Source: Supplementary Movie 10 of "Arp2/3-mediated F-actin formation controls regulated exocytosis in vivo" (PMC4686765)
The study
The authors dissect salivary glands from third-instar Drosophila larvae, keep them alive in culture, and film large secretory granules (normally 3-8 µm across) fusing with the apical plasma membrane and releasing mucin cargo into the gland lumen. They use drugs and RNAi to test what actin does in this process.

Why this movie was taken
It is part of the drug experiments. An already secreting gland expressing Sgs3-GFP (shown in white), a fluorescent secretory cargo protein that fills the granules and enters the lumen when secreted, was treated with 3 µM latrunculin A, which blocks actin polymerization. The drug was added immediately before imaging. Only the cargo is labelled; actin and membranes are not shown. Single panel, the full imaging field; Supplementary Movie 9 is a magnified part of it. Confocal time-lapse; the printed clock runs from 00:00:00 to 01:44:10, apparently h:min:s. Scale bar 5 µm. Gland regions are not labelled in the frames.

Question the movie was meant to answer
How do the secretory granules and their cargo behave over time when actin polymerization is blocked?

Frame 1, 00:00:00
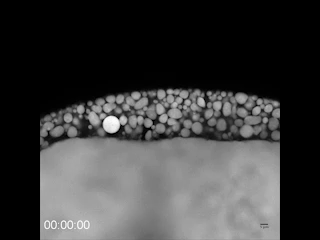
The salivary gland epithelium is a single layer of large secretory cells, seen here in section between the unlabelled medium on its basal side and a wide lumen on its apical side. Its cells make mucin "glue" proteins such as Sgs3 and package them into giant granules. Sgs3-GFP packs the cytoplasm with separate round to oval granules, mostly within the normal 3-8 µm range; the dark gaps are cargo-free cytoplasm and probably nuclei. The lumen is already filled with Sgs3-GFP, so this gland had been secreting before the drug arrived.

Normally, a granule fuses with the apical membrane and opens a pore. From other work, actin and myosin II then assemble on the fused granule's membrane and help squeeze out its viscous cargo while its membrane crumples (PMC10501449). Latrunculin A sequesters actin monomers, so the movie tests which of these steps, and which aspects of granule organisation, need actin polymerization.

At time zero the drug has had almost no time to act, so this is close to a baseline: granules are distinct and the apical border is smooth, without obvious cargo-filled bulges into the cells. One granule is exceptional, a sphere about 11 µm wide and roughly 1.6 times as bright as its neighbours. It has probably just fused: in the study's untreated glands, granules swell, round up and brighten as they fuse with the apical membrane. Maturing granules acidify, which quenches Sgs3-GFP (PMC9813115), so opening a pore would relieve the quenching. A single frame cannot exclude more concentrated cargo instead.

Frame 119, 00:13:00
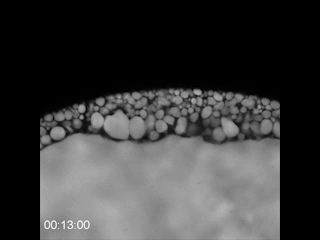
Granules are fusing but not emptying, and those near the apical membrane merge into oversized compartments. About ten granules abruptly brighten, typically 1.4-1.5 times, and then round up, swell or join a neighbour. One near the edge of the field does so at about 6 minutes. In the study's untreated glands the same flash marks fusion and the granule empties within about two to three minutes; here that granule is still full and round at 13 minutes. The flash probably reports loss of acid quenching as a pore opens, either to the lumen or to a compartment already open to it.

The very bright granule fades by a third over 11 minutes while the lumen does not, so bleaching cannot explain it. It may be losing cargo slowly through a narrow pore, though drift out of focus could contribute. At about 12:10 a granule on the basal side of its swollen neighbour flashes, opens into that neighbour, and within half a minute the bright granule joins too. This leaves one body about 16 µm wide, peaked where the third granule entered. Further along, a chain of touching granules becomes a single teardrop within half a minute.

Granules on the basal side stay mostly small and separate. The large bodies match the lumen's Sgs3-GFP intensity but keep a dark rim against it. The apical surface has become scalloped over them. Lost actin support probably lets fused membranes expand and fuse again.

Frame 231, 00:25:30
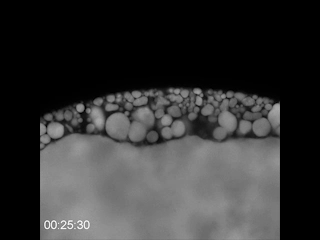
The enlarged compartments are persisting rather than emptying, while fresh fusions spread the phenotype. The 16 µm body loses its peak within two minutes and becomes nearly spherical, as membrane tension would produce once fused membranes relax. It then hardly shrinks over ten minutes. Its neighbour stays pressed against it without merging, so contact alone is not enough for fusion.

Several more granules brighten in a single step. At about 13:30 a wedge-shaped one flashes by about half, becomes a sphere within a minute, then dims slowly over ten minutes without collapsing; an untreated granule would have emptied in two to three minutes. At about 15:20 an elongated granule flashes and is absorbed within about two minutes by the large body behind the flattened pair. The teardrop becomes a large oval and rounds up, and other apical granules reach about 11 µm. Basal granules still stay mostly small, so enlargement seems tied to the secretory surface.

One small apical granule swells slightly and becomes dimmer than both its neighbours and the lumen, without any flash. Its cargo is probably being diluted by fluid entry, or it is starting to leave the focal plane. The lumen and large bodies fade together, as bleaching would produce.

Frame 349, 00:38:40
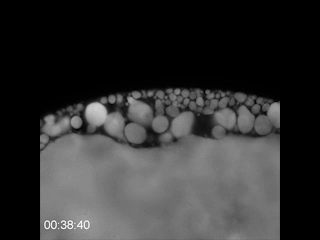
Apical compartments grow in steps by taking in granules that flash first, and the products still do not empty. Near the far end of the epithelium, an elongated granule brightens at about 25:40 and opens into the small apical granule below it within about a minute, giving a single tall oval. At about 36 minutes another granule flashes on its basal side and becomes its basal-facing peak by 38:40. The order, flash and then merger, suggests that the granule's acidic interior neutralises through a narrow connection before the two membranes open widely. Beside the flattened pair, two small granules join into a bilobed body that rounds up within minutes to about 10 µm, while their neighbour expands to over 14 µm.

A body of about 14 µm takes in a flashing granule at about 26 minutes, then sharpens into focus and rounds while staying much brighter than the lumen. Its cargo is therefore not mixing freely with luminal cargo, though viscous mucin behind a narrow pore could also stay concentrated. It lies away from the lumen here, which weakens my link between enlargement and the apical surface, though it may contact it outside this plane.

The 16 µm body now looks smaller, tapered and blurred, and the dim granule has nearly vanished; movement out of focus explains both at least as well as secretion. Many basal granules remain small.

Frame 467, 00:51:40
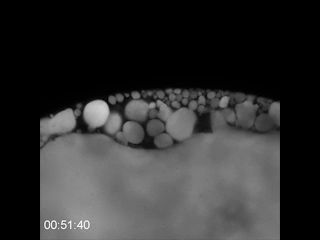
Apical compartments keep enlarging by taking in neighbours, and one now appears to open widely into the lumen. Beside the dark cytoplasmic gap, a small apical granule and the larger body above it lose their separate outlines from about 43 to 47 minutes. Sgs3-GFP then runs without a dark rim from lumen into cell at nearly luminal brightness, the clearest sign so far of luminal continuity. The pocket stays filled rather than collapsing, as expected if membranes can fuse but cannot be squeezed flat without actin, although a focal shift could have exposed this opening.

Near one edge of the field, a round granule joins an irregular body within about two minutes, leaving a pointed end that soon blunts. The tall oval gains a basal-facing horn where a granule flashes at about 40:15 and opens into it within two minutes. A tapered body rounds up and reaches about 19 µm. Flashes now also occur inside the basal store, one at about 47:20 near this body and another at about 50:40, so fusion is no longer confined to the apical side.

The brightest body expands to about 16 µm, still nearly twice as bright as the lumen beneath it, so its cargo remains largely separate. Many basal granules stay small.

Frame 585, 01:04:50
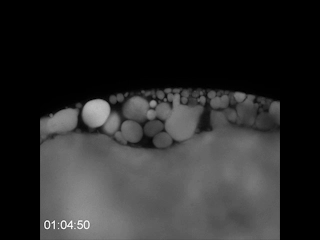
Compound fusion is now reaching into the basal granule store. The largest apical body, about 19-20 µm across, extends a horn toward the dark cytoplasmic gap just after a granule flashes there at about 58:40. It then gains a basal-facing chimney in two steps: one granule flashes against its basal side at about 1:01:45 and is absorbed, and a second flashes just beyond it at about 1:03 and opens into it. Sgs3-GFP is even from body to chimney, and the chimney is about one granule wide (4 µm), so these granules now share a common interior with the body. Without actin, its membrane probably cannot be retrieved or compressed, leaving it available as a target for further fusion. This qualifies my earlier view that basal granules are largely spared, though many still are.

Deeper in the cell, the granule that had flashed at the end of the last interval sits beside an unfused, dimmer one. At about 54:30 the dimmer one brightens in a single step to match it, and the two become a bilobed body within about a minute. The step suggests that the second granule was neutralised through the first. Failure to round up leaves the extent of fusion uncertain.

The open pocket remains filled, and the brightest body stays separate from luminal cargo. The horned oval fades and blurs, through either dilution or focal movement.

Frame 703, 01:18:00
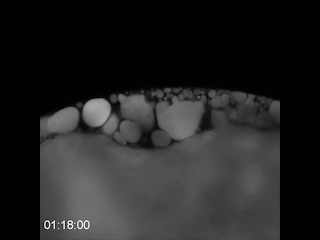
The epithelium now undergoes its most extensive merging of large compartments so far, while new single-granule flashes become rare; only one is clear, at about 1:16. Two neighbouring compartments do most of the growing. At about 1:05 the small bright granule wedged between them empties into the medium-sized body beside it, which briefly points toward the granule's old position and then rounds. Separately, the large oval joins the dim apical granule. The dim granule begins to brighten about a minute before the boundary opens at roughly 1:06:50, perhaps because cargo first passes through a narrow connection. The waist then fills out, leaving one tapered body. The other bright granule fades gradually and is later lost against that body's flank, consistent with its Sgs3-GFP being diluted.

By 1:11:30 the largest body has opened into its medium-sized neighbour. The cleft between them smooths over the next 4 minutes, leaving a compartment about 29 µm wide. Its basal chimney shortens into this body, so fused membrane still relaxes under tension without polymerizing actin.

Yet the body does not empty. It stays about a third brighter than the adjacent lumen, arguing against free mixing there. A narrow pore remains possible: when Arp2/3 is inhibited in these glands, pores stall at about 0.5 µm (PMC10501449), too small to see here. The apical granule pressed against the body remains separate.

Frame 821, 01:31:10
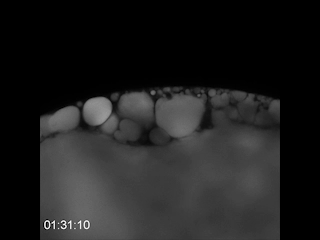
Large-scale merging slows, and the giant compartments persist without emptying. Within the first two minutes, the tapered body loses the small granule on its basal shoulder and its flank fills out there, so it has probably absorbed that granule. Its basal side then rounds. The largest body also advances about 3 µm toward the basal membrane, leaving a thinner layer of small granules. Two granules in this layer flash, at about 1:18:45 and 1:26, and then dim, shrink and disappear, the first over about 7 minutes and the second over 3. They have probably drained into the giants beside them, although some may have moved out of plane. So the last basal granules can still fuse, but they do so rarely.

At the apical border, an oval granule and its smaller neighbour lose the dark rim between them gradually from about 1:22 to 1:26, becoming one heart-shaped body. Neither flashes, and the cleft is still there at 1:31:10, unlike earlier products that rounded within minutes. A narrow neck could explain this, as could two overlapping granules.

The granule pressed against the largest body becomes dimmer and blurrier late on, but it has only about half that body's signal, so their cargo has not mixed. The brightest body also remains separate from luminal cargo.

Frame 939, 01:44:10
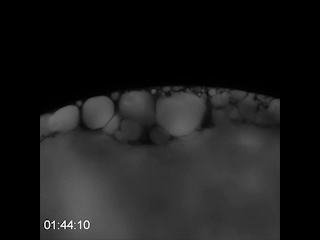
The brightest compartment finally dilutes its cargo, and it swells instead of emptying. From about 1:33:30 its Sgs3-GFP drops by some 30% within two minutes, to slightly below its neighbours' level, while its diameter grows by about a tenth. In a sphere that adds roughly 30% to the volume, so nearly all the cargo is still inside, spread through more space. Bleaching would not dim one body so suddenly. Either it has fused with a cargo-poor compartment above or below this plane, or fluid has entered through a new opening or across the membrane. The dark rim against its visible neighbour remains, so that neighbour was not the partner. It stays about 1.6 times as bright as the lumen beneath it, so free mixing with luminal cargo is not evident.

Elsewhere little changes, and no granule flashes, so new fusions have all but stopped in this plane. The heart-shaped body keeps its cleft, so complete fusion there remains unproven, and the dim granule against the largest body stays separate. Over 104 minutes in latrunculin, granules could fuse, round up and mix cargo, but the giant compartments persist. In the study's untreated glands, fused granules empty within about two to three minutes. This fits actin polymerization being needed to limit compound fusion and expel cargo.

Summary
Salivary gland cells package Sgs3 into large granules that fuse with the apical membrane and release it into the lumen. From other work, actin and myosin II squeeze fused granules empty. At 0:00, just after latrunculin was added, the cells held many separate granules beside an already filled lumen. Granules then flashed: they brightened about 1.5 times in one step, then rounded up or opened into a neighbour. The same flash accompanies fusion in the study's untreated glands, where granules then empty within about two to three minutes; here they stayed full. By 13 min, apical granules were merging, and by 25:30 many were oversized and round. Flashes spread into the basal store, and by 51:40 one pocket looked continuous with the lumen. By 1:04:50 the largest body had taken in basal granules. Between 1:04:50 and 1:18, two compartments did most of the growing; the largest became about 29 µm wide. Flashes became rare after 1:05, and none was seen after 1:26. Around 1:33-1:35 the brightest body swelled and dimmed. At 1:44:10 the giants persisted, and small basal granules were much depleted where giants filled the cells.

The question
The movie answers it largely. With actin polymerization blocked, granules still fuse, as the flashes and mergers show, but their cargo is not expelled; they form persistent giant compartments by compound fusion (0:00, 25:30, 51:40, 1:18, 1:44:10). Against the untreated glands, this supports actin being needed to empty granules and limit compound fusion. The study's cytochalasin D movie shows similar giants, some broadly continuous with the lumen. Fusion with the apical membrane is less direct here: the pocket at 51:40 is the best view, and the flashes probably report loss of acid quenching through pores too small to see. Brightness differences from the lumen show poor mixing, not absence of a pore. Small losses of cargo could go unnoticed beside a full lumen. No membrane or actin label is shown, and focal drift and bleaching complicate individual events.

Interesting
1. Fusion seems to spread from granule to granule. Granules deep in the store flash and then open into a body, or match a partner that flashed earlier, as at 54:30, so neutral compartments may neutralise the next granule through a narrow pore. Confidence: high for the flashes, moderate for pH as their cause. Test: pair a pH-insensitive cargo tag with Sgs3-GFP and put a membrane-impermeant dye in the lumen.

2. Contact does not guarantee fusion. The dim apical granule stayed pressed against the largest body from 1:18 to 1:44 while other neighbours merged. Granules may differ in maturity or fusion machinery. Confidence: high for persistent separation in this plane, low for the cause. Test: image SNAREs, PI(4,5)P2 and maturation markers alongside cargo.

3. Compartments can dilute without emptying. The brightest body lost about 30% of its signal while its volume rose by roughly the same fraction, so its cargo was largely retained. Fluid entry could hydrate the mucin, or a cargo-poor compartment could have joined from outside the plane. Confidence: moderate for retention, low for the cause. Test: vary osmolarity or block ion channels while filming whole volumes.

